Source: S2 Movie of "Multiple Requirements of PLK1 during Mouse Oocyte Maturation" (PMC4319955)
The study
The authors combine acute small-molecule inhibition with live imaging and immunostaining of mouse oocytes to test what PLK1 does during meiotic maturation, the period after oocytes are released from prophase arrest.

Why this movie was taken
It is part of the experiments on meiotic resumption, comparing PLK1 inhibition with partial CDK1 inhibition. Three oocytes are shown side by side, labelled control (left), BI2536 (middle; PLK1 inhibitor, 100 nM) and flavopiridol (right; used at 1 µM to partially inhibit CDK1). Oocytes express H2B-EGFP (green, chromosomes; maximum intensity z-projection), whose volume is used to follow condensation. Fluorescent 70-kDa dextran-TAMRA was injected into the cytoplasm (red, single confocal section) and is used to test nuclear envelope permeability. A grey transmitted-light image appears to be overlaid. The clock in the right panel gives time after induction of meiotic resumption, from 00:22 to 03:00, apparently h:mm; 80 frames, so about 2 min apart. No scale bar is given.

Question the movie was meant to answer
When do the chromosome signal and the dextran distribution change, and how does their relative timing compare among the three conditions?

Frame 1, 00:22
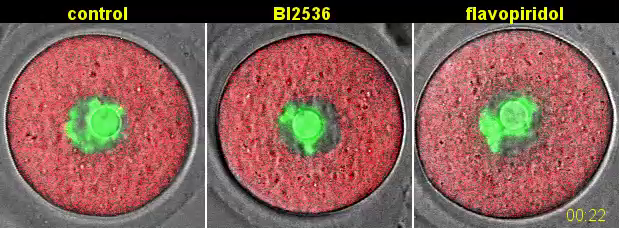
Each of these fully grown mouse oocytes holds its chromosomes in a large nucleus, the germinal vesicle. During prophase arrest, cAMP and PKA keep CDK1-cyclin B inactive; after release, rising CDK1 activity normally condenses the chromosomes and dismantles nuclear pores and lamina until the envelope fails. PLK1 can help activate CDK1 through CDC25, and in other cells it also acts on condensin and nuclear pore proteins. The experiment can therefore ask whether blocking PLK1 merely mimics weak CDK1 activity or separates condensation from envelope breakdown. Flavopiridol also inhibits other CDKs, so it is not a perfectly clean comparison.

At 22 minutes after induction, all three oocytes still have a working nuclear barrier: the 70-kDa dextran, too large to diffuse readily through intact pores, fills the cytoplasm but leaves the nucleus dark, most clearly beside the chromatin in the BI2536 oocyte. H2B-EGFP marks chromatin gathered around the large round nucleolus, with irregular clumps extending into the nucleoplasm and no separate, compact chromosomes yet. Signal across the nucleolus probably comes largely from chromatin above and below it in the projection. Neither inhibitor has produced a clear difference yet; chromatin layout varies, but one oocyte per condition cannot tie that to treatment.

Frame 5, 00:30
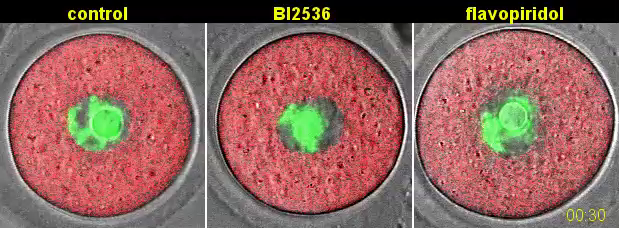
All three oocytes remain in the lag before envelope breakdown: the nuclear barrier holds, with the dextran still sharply excluded from the nucleoplasm beside the chromatin. CDK1 activity is therefore probably still below the level needed to dismantle pores and lamina, even in the control, so neither inhibitor can yet be said to delay this step.

The chromatin is being shifted about rather than obviously compacted. In the BI2536 oocyte, the round nucleolar outline fades from view, but H2B-EGFP lies over the nucleolus just as strongly as before and the chromatin keeps nearly the same projected area. The outline comes from the transmitted-light image, so the nucleolus has more likely moved slightly out of focus than been buried or dissolved; in other work, cytoskeletal forces jostle the mouse oocyte nucleus and its contents (PMC9424315). In the control, the gaps between the nucleolar chromatin and the outer clumps look somewhat clearer, which could be early condensation or just a changed view. The flavopiridol oocyte keeps its nucleolar rim and clumps. None shows separate chromosomes, so condensation timing cannot yet be compared.

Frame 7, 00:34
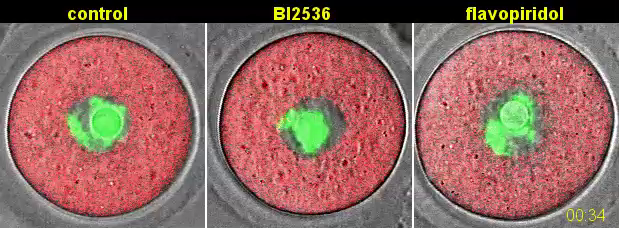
All three nuclei still keep the dextran out, so no envelope has failed by 34 minutes, and pore and lamina disassembly has not gone far enough to admit a 70-kDa molecule. In the BI2536 oocyte, a spur of chromatin now overlaps dextran at the nuclear edge. This is not a leak, because the nucleoplasm beside it stays dark. The projected chromatin probably lies against a part of the envelope above or below the single dextran section, perhaps where the nucleus bulges or has shifted.

Chromatin continues to regroup. In the flavopiridol oocyte, H2B-EGFP draws into a few thicker blocks around and beside the nucleolus, opening clear nucleoplasm between them. In the control, the gap between the nucleolar rim and the outer arc widens on one side while another gap fills. Early condensation could contribute, but rotation of the nucleus would also change the outline this way. Without separate chromosomes in any oocyte, partial CDK1 inhibition cannot yet be said to differ from PLK1 inhibition.

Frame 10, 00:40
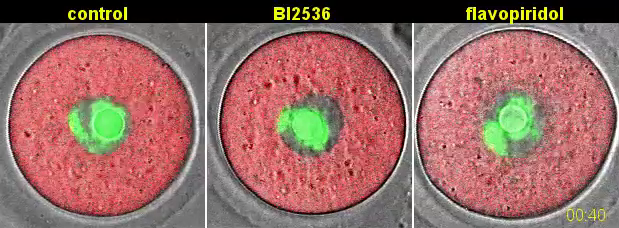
All three oocytes still have a sealed germinal vesicle at 40 minutes, with the nucleoplasm beside the chromatin as dark in dextran as before. CDK1 activity has probably not yet dismantled enough pores and lamina, even without an inhibitor.

Inside, the chromatin keeps shifting. In the BI2536 oocyte, the round nucleolar outline is visible again by 38 minutes and the chromatin lobe beside it swings sideways. The return of the outline, under equally strong H2B-EGFP signal, shows that the nucleolus was there throughout and that its earlier fading was probably a matter of focus; the swinging lobe is the better evidence that the nucleus or its chromatin is turning. In the flavopiridol oocyte, the clump beside the nucleolus draws into a rounder, smoother block. In the control, the outer arc remains separated from the nucleolar chromatin by a clear gap. Both changes could be early condensation, but no individual chromosomes are resolved.

Peripheral chromatin now overlaps dextran at the nuclear edge in all three oocytes, so this is not specific to PLK1 inhibition and probably reflects chromatin near the envelope outside the dextran section.

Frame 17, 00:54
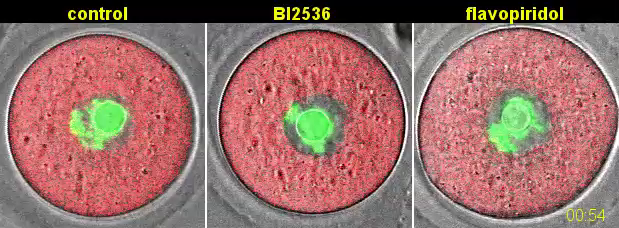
The control oocyte's nuclear barrier begins to fail at 54 minutes. Dextran in the nucleoplasm is still at about a tenth of the cytoplasmic level at 52 minutes and rises to about a third at 54, while the nucleolus stays dark. Dextran now speckles the whole clumped side of the chromatin, so this is more than chromatin overlapping the nuclear edge. CDK1 activity has probably dismantled enough pores to let a 70-kDa molecule through, though filling is far from complete.

The control chromatin becomes somewhat lumpier beside the nucleolus from about 50 minutes, and its projected area has shrunk by about a tenth since the start. Condensation probably began before the barrier gave way, but the change is small, and part of the ragged look at 54 minutes comes with the entering dextran.

Both inhibited nuclei still exclude dextran, so a lag behind the control is beginning. In the BI2536 oocyte, the nucleolar outline fades around 46 minutes and returns from 50, while the chromatin keeps its area and its side lobe shifts, which fits a moving nucleus rather than compaction. The flavopiridol oocyte keeps its nucleolar rim and a broad attached mass. Chromosomes are not resolved in any oocyte.

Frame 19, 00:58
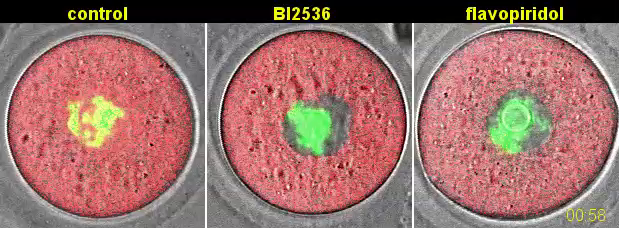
The control oocyte completes the loss of its nuclear barrier. Dextran in the nucleoplasm climbs from about a third of the cytoplasmic level at 54 minutes to about 80% at 56 and matches the cytoplasm at 58. Filling thus takes about two to three frame intervals, which fits large-scale opening after pore and lamina disassembly as CDK1 activity rises. The dense nucleolus resists longer: it is still almost free of dextran at 56 minutes, then loses its round outline and becomes largely filled by 58, with only a faint dextran-poor remnant. Nucleolar dispersal therefore follows envelope opening by a few minutes here.

The chromatin left behind forms irregular, sharper-edged masses, and its projected area drops abruptly with entry. Most of the visible compaction in the control thus accompanies or follows breakdown, with only a small decrease before it; individual chromosomes remain unresolved.

Both inhibited nuclei still exclude dextran, so breakdown now lags the control in this set. In the BI2536 oocyte, the nucleolar outline fades from view again, but the chromatin keeps its area, so focus or turning explains this better than nucleolar dissolution. The flavopiridol oocyte keeps its nucleolar rim, without clear condensation.

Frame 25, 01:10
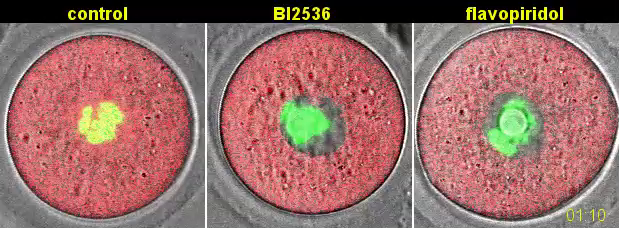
The control oocyte, its envelope already open, gathers its chromatin: between 58 and 62 minutes the spread masses draw into one compact cluster with a notch on one side. Its projected area reaches about 60% of the starting value by 66-68 minutes, then the cluster roughly holds its form to 70. The narrowing gaps suggest that the masses are being brought together as well as condensing. Loss of the nuclear space could let them collapse inward; early microtubule assembly probably also acts on them, since other mouse oocyte work sees microtubules nucleate on breakdown (PMC7253481), but microtubules are not labelled. Individual chromosomes remain unresolved.

Both inhibited nuclei still exclude dextran, so breakdown in each is now at least 16 minutes behind the control. In the BI2536 oocyte, the round nucleolar outline is sharp again at 62 minutes, so its fading at 58 was not dissolution, and its chromatin area has not yet changed. The flavopiridol oocyte also keeps its nucleolus, while chromatin lies closer around it and in a denser adjoining clump, with about a tenth less projected area than at the start. That could be slow condensation before breakdown, or another turn of the nucleus.

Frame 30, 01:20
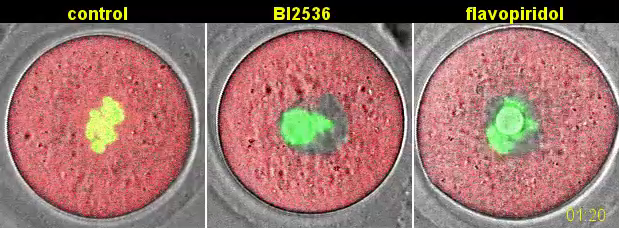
The inhibitor-treated oocytes still keep their nuclear barriers at 80 minutes, now at least 26 minutes after dextran began to enter the control nucleus. Neither treatment has yet let CDK1-driven pore and lamina disassembly reach the point of failure.

In the BI2536 oocyte, the envelope is visibly deformed: cytoplasmic dextran occupies a deep indentation between the chromatin and a nuclear lobe, while the nucleoplasm stays dark. Cytoskeletal pushing or a softening lamina could cause this; neither is labelled. Its side lobe of chromatin merges into a compact mass around the nucleolus with a changing spur, and its projected area starts to fall after 76 minutes, having been steady until then. Condensation inside the sealed nucleus is the likely reason, although turning could contribute. The flavopiridol oocyte keeps its nucleolus, and its chromatin covers about a sixth less area than at the start, so it too may be condensing slowly.

The control chromosomes keep rearranging. By about 76 minutes the notch in their cluster closes, and the cluster then lengthens into a knobbly group of rounded lumps. These are probably condensed bivalents packed together, perhaps moved by early spindle microtubules, though they still cannot be counted individually.

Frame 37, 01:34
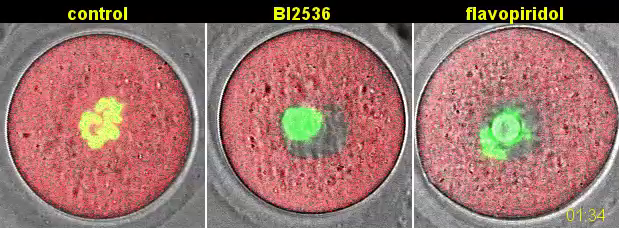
The BI2536 and flavopiridol nuclei still exclude dextran at 94 minutes, 40 minutes after entry began in the control. In the BI2536 oocyte, the deep indentation shallows by about 90 minutes as the nuclear lobe shortens and the outline fills out, though a blurred shallow notch remains. The deep deformation therefore did not itself breach the envelope, which fits cytoskeletal forces pushing on a compliant but sealed nucleus. Its chromatin spur also draws in, leaving one rounded mass at one side. The projected chromatin area has now fallen by about a quarter since 76 minutes while the nucleus stays nearly the same size, so condensation has probably advanced without a permeable envelope; turning could explain only part of so steady a decline.

The flavopiridol oocyte keeps its round nucleolus and a broad chromatin area that has stayed nearly level since about 80 minutes, although the chromatin around the nucleolus becomes more uneven and lumpy.

In the control, the chromosome cluster opens into a curled chain of rounded lumps around a central gap. Growing microtubules are probably separating the bivalents from one another: in other mouse oocytes, individualization takes less than an hour after breakdown, well before a true prometaphase belt forms at about 2 hours (PMC4501430).

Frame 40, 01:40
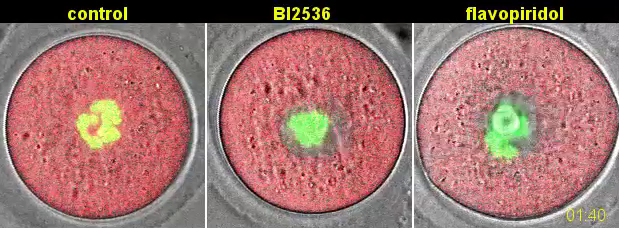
The BI2536 oocyte's nuclear barrier is failing, about 44 minutes after the control's. Dextran in the nucleus rises from about a tenth of the cytoplasmic level at 96 minutes to a quarter at 98 and about 40% at 100. It rises together beside the chromatin, on the far side and over the chromatin itself, which argues against another indentation and shows no clear local breach; small openings all over the envelope, or a local one with fast spreading inside, would both fit. The level is climbing more slowly than in the control. No dark nucleolus stands out in the filling nucleus, unlike in the control, so it may already have dispersed or may lie outside the dextran section. The chromatin was already a compact mass and now shifts inward, becoming more angular; individual chromosomes remain unresolved.

The flavopiridol nucleus still excludes dextran and keeps its nucleolus. Its chromatin gathers into a broader mass on one side, through regrouping or turning.

The control chromosomes keep their open, curled arrangement, consistent with bivalents held around a growing but unlabelled microtubule mass.

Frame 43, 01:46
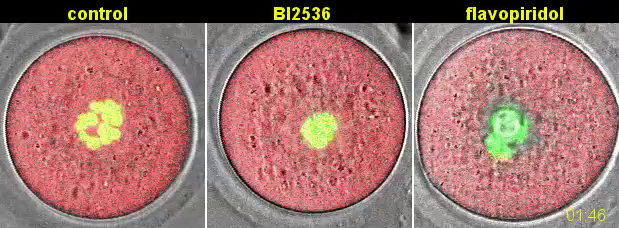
The BI2536 oocyte's nuclear envelope has now failed: nuclear dextran reaches about 60% of the cytoplasmic level at 102 minutes, three quarters at 104 and full equality at 106, over the chromatin as well as beside it. Filling took about 8-10 minutes from the first rise, against about 4-6 in the control. This slower course suggests that fewer or smaller openings formed at first. Inefficient pore disassembly without PLK1 could cause it: in C. elegans embryos, PLK-1 drives the step of pore disassembly that makes the nucleus permeable (PMC10355831). A slower rise of CDK1 activity would look the same.

Its chromatin shrinks from an angular mass to a small rounded cluster, much as the control cluster drew together after breakdown. It had already lost about a quarter of its projected area beforehand, so condensation probably advanced without full PLK1 activity while envelope opening lagged.

The flavopiridol nucleus still largely excludes dextran and retains its nucleolus, with chromatin lying more tightly around it by 106 minutes, possibly through slow condensation; a faint rise in nuclear dextran could be a slow leak or out-of-section cytoplasm. The control's rounded lumps remain around a central gap, with slightly clearer separations.

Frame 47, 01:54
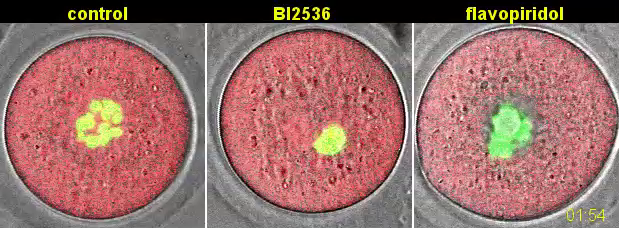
The BI2536 oocyte's chromosomes draw into an even tighter cluster, with about half their starting projected area, and move about half the cluster's width toward the cortex, mostly before 110 minutes. The cluster is already little more than half as large as the control's was at its tightest. The space it leaves is filled with dextran and unusually free of granules, so it is probably former nucleoplasm that the large organelles have not yet entered. Actin-driven flow, early microtubules or collapsing envelope remnants could be carrying the cluster; none is labelled. It does not open into separate lumps, but the control cluster was also closed at this stage after breakdown, so a PLK1 effect on chromosome spreading cannot be judged yet.

The flavopiridol nucleus still mostly keeps dextran out, an hour after the control's began to open, although its level has crept up to about a fifth of the cytoplasm's. The nucleus has shrunk by nearly a fifth in cross-section, as reported before breakdown in other mouse oocytes (PMC4016838), and chromatin lumps crowd around the nucleolus. The faint dextran could be a slow leak, or cytoplasm above and below the smaller nucleus.

The control bivalents hold their arrangement around the central gap with small shifts, suggesting a stable early microtubule mass.

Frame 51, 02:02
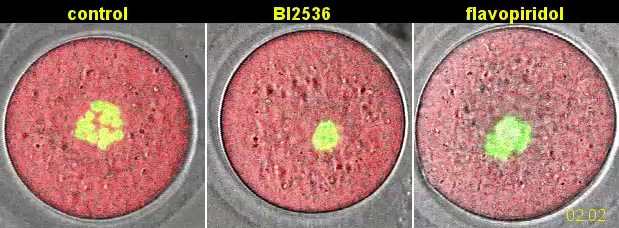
The flavopiridol oocyte's nuclear envelope has failed, just over an hour after the control's and some 20 minutes after entry began in the BI2536 oocyte. Dextran, which had been creeping up to about a quarter of the cytoplasmic level by 116 minutes, reaches nearly 40% at 118, half at 120 and three quarters at 122, over the chromatin as well as beside it. Partial CDK inhibition therefore delayed breakdown without preventing it, probably because CDK1 activity took longer to reach the threshold for pore and lamina disassembly. The climb is as slow as in the BI2536 oocyte and slower than in the control, so slow entry is not specific to PLK1 inhibition.

Its chromatin remains a broad mass, with about a sixth less area than at the start, and a pale nucleolus is still visible within it. The BI2536 chromatin had lost about a quarter of its area and looked like one compact mass when its envelope failed. This suggests that PLK1 inhibition does not simply mimic weak CDK1 activity, but the difference is one of degree, and one oocyte per condition cannot settle it.

The BI2536 cluster narrows slightly but stays closed; the control bivalents draw closer around their central gap.

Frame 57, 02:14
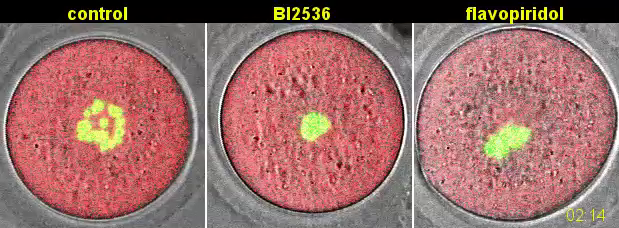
The flavopiridol oocyte finishes opening its nucleus and then compacts its chromatin. Dextran reaches the cytoplasmic level by about 126 minutes, roughly 10 minutes after its sharp rise began. The broad chromatin mass shrinks by about 40% between 122 and 130 minutes into an elongated, two-lobed cluster beside a granule-poor zone of dextran that is probably former nucleoplasm. The pale nucleolus in the transmitted-light image fades over about 124-130 minutes, while dextran fills its place nearly in step with the nucleoplasm. A nucleolar remnant may thus outlast envelope opening briefly, but it does not exclude dextran as the control's did. The abrupt compaction after breakdown is shared by all three oocytes; the BI2536 oocyte differed in how much came before it.

The BI2536 cluster moves about half its width back toward the oocyte centre, suggesting active forces, perhaps actin or microtubules, still act on it. It remains closed over 30 minutes after entry began, whereas the control cluster was already knobbly about 25 minutes after breakdown. PLK1 inhibition may therefore impair chromosome spreading, perhaps by altering early spindle assembly.

The control bivalents spread into a ring of distinct lumps around a central one, probably as microtubules push them outward.

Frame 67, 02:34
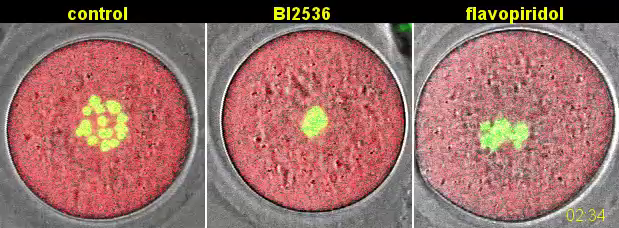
The flavopiridol oocyte now starts to spread its chromosomes, while the BI2536 oocyte still does not. After partial CDK inhibition, the two-lobed cluster stays closed to about 140 minutes. It then becomes notched and knobbly, and by 154 minutes it is an uneven, curved group of lumps. This begins roughly 20-25 minutes after envelope failure, close to the control's interval, so the flavopiridol oocyte seems to run late but follow a similar course.

The BI2536 cluster only changes from rounded to slightly oval, with no separate lumps more than 50 minutes after dextran entry began. Delayed breakdown alone therefore no longer explains its closed state. PLK1 probably has a further role in spreading chromosomes; in other mouse oocyte work it helps remodel microtubule-organizing centres and build the spindle, but neither is labelled here.

The control ring resolves into about a dozen distinct bodies, fewer than the 20 bivalents of a mouse oocyte, so some must still touch or overlap. Its width barely changes, suggesting that neighbours are separating within an established, probably microtubule-supported arrangement.

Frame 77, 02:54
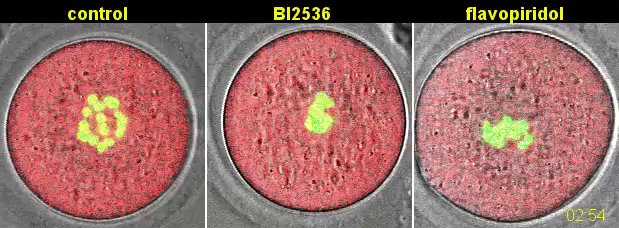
The BI2536 oocyte's chromosome cluster finally begins to deform, so PLK1 inhibition now looks like a strong delay or weakening of spreading rather than a complete block. The cluster stays a closed oval to about 164 minutes, then a notch appears near 168, and by 174 it is a lobed body about a third longer. This starts nearly 70 minutes after dextran entry began, against 20-25 minutes in the other two oocytes. In other PLK1-inhibited mouse oocytes, chromosomes stay clumped at the ends of microtubules from a transient monopole and individualize late (PMC4501430), so a one-sided microtubule mass is a likely cause here, though none is labelled. Turning could also expose a longer side; individual bivalents are still not separated.

The flavopiridol oocyte's chromosomes keep rearranging without steady spreading: a gap deepens between two groups by 158 minutes, closes by about 168, and leaves an elongated, knobbly band. Bivalents are probably being moved by an immature spindle.

The control ring keeps its width, while its inner bodies line up and outer neighbours touch again, suggesting local shuffling within a stable arrangement.

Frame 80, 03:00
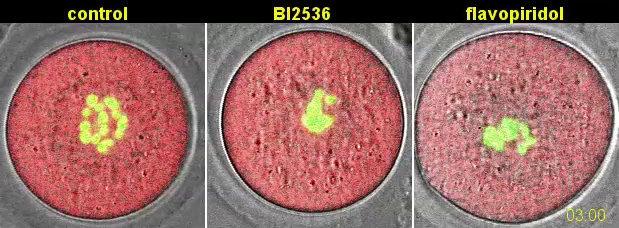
The BI2536 oocyte is now drawing individual chromosomes out of its cluster, which supports delayed or weakened spreading rather than a complete block. The notch deepens by 178 minutes, and by 180 a small body, probably one bivalent or a few, sits almost free beside a tapered arm, while most chromatin remains in one mass. Simple turning explains this less well than pulling or pushing by microtubules, perhaps from a mass that first formed on one side of the cluster.

In the flavopiridol oocyte, a gap reopens by 178 minutes and widens, leaving a curved chain of lumps beside a broader mass, so its bivalents are still being sorted. The control ring keeps its width as its bodies become slightly more distinct.

Across the movie, dextran entry began at about 54 minutes in the control, 98 with BI2536 and 116-118 with flavopiridol, and took about 4-6 minutes in the control but 8-10 in both inhibited oocytes. Projected chromatin area fell before entry by about 10%, 25% and 17%, then sharply after it in all three. This suggests that PLK1 inhibition delays envelope opening more than condensation, but the contrast with partial CDK1 inhibition is one of degree. With one oocyte each and projected area rather than volume, it remains provisional.

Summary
Release from prophase arrest normally raises CDK1 activity, which condenses chromatin and dismantles the nuclear envelope. All three oocytes began with chromatin around a nucleolus and dextran shut out of the nucleus.

In the control, dextran began to enter at 54 minutes and filled the nucleoplasm by 58, when the nucleolus dispersed. Chromosomes gathered by 62-68 minutes, turned knobbly around 74-80, and later spread into a ring of distinct bodies, probably bivalents arranged by an unlabelled spindle.

With BI2536, chromatin compacted from about 76 minutes inside a sealed nucleus. Dextran entered from 98 and filled the space by 106. The chromosomes then formed a cluster about half the area of the control's tightest one, stayed closed until about 164-168 minutes, and had a small body nearly free by 180.

With flavopiridol, nuclear dextran crept up faintly from about 106 minutes, rose steadily from 116-118 and matched the cytoplasm by 126. Chromatin compacted sharply by 130 and opened into lumps from about 140-154. Both inhibitors thus delayed breakdown, but the later chromosome behaviour differed.

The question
The movie answers this partly. Dextran timing is clear: entry began at about 54 minutes in the control, 98 with BI2536 and 116-118 with flavopiridol. Filling took about 4-6 minutes in the control and 8-10 in both inhibited oocytes. At 00:54 the control is already leaking, at 01:34 both inhibited nuclei are still sealed, and by 02:02 all three are permeable.

Condensation timing is less certain. Projected chromatin area fell before entry by about 10% in the control, 25% with BI2536 (all after 01:16) and 17% with flavopiridol (mostly before 01:20), and then dropped by a further third to a half in every oocyte after entry. This suggests that PLK1 inhibition delays envelope opening more than condensation. Partial CDK1 inhibition left a broader mass at entry, but the difference is one of degree. Area depends on viewing angle, no volumes were measured, and each condition has one oocyte.

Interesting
1. BI2536 chromosomes stayed bunched for nearly 70 minutes after entry began, against roughly 20-25 in the other oocytes. I am fairly sure of the delay. In another movie of this study, BI2536 chromosomes also stay clumped, beside a microtubule mass that forms promptly, and separate around it after about 60-90 minutes. Other work links late individualization to unfragmented organizing centres and a transient monopole (PMC4501430). Adding BI2536 after breakdown while imaging organizing centres, with washout, would separate this from late breakdown.

2. The sealed BI2536 nucleus was deeply indented near 80 minutes and largely recovered by about 90. Cytoskeletal forces may be pushing on a softened lamina. The indentation is clear, but its link to PLK1 is weak. Labelled lamin, actin and microtubules, with depolymerizing drugs and more oocytes, would test it.

3. In the control, the nucleolus still shut out dextran when the nucleoplasm was about 80% filled. No such dark body appeared in either inhibited nucleus, although flavopiridol's pale nucleolus stayed visible until about 124-130 minutes. With a long delay the nucleolus may loosen before the envelope opens. I am only moderately sure, because the dextran is a single section that could miss it. A nucleolar marker imaged through the whole nucleus, with graded and more selective CDK1 inhibition, would test this.

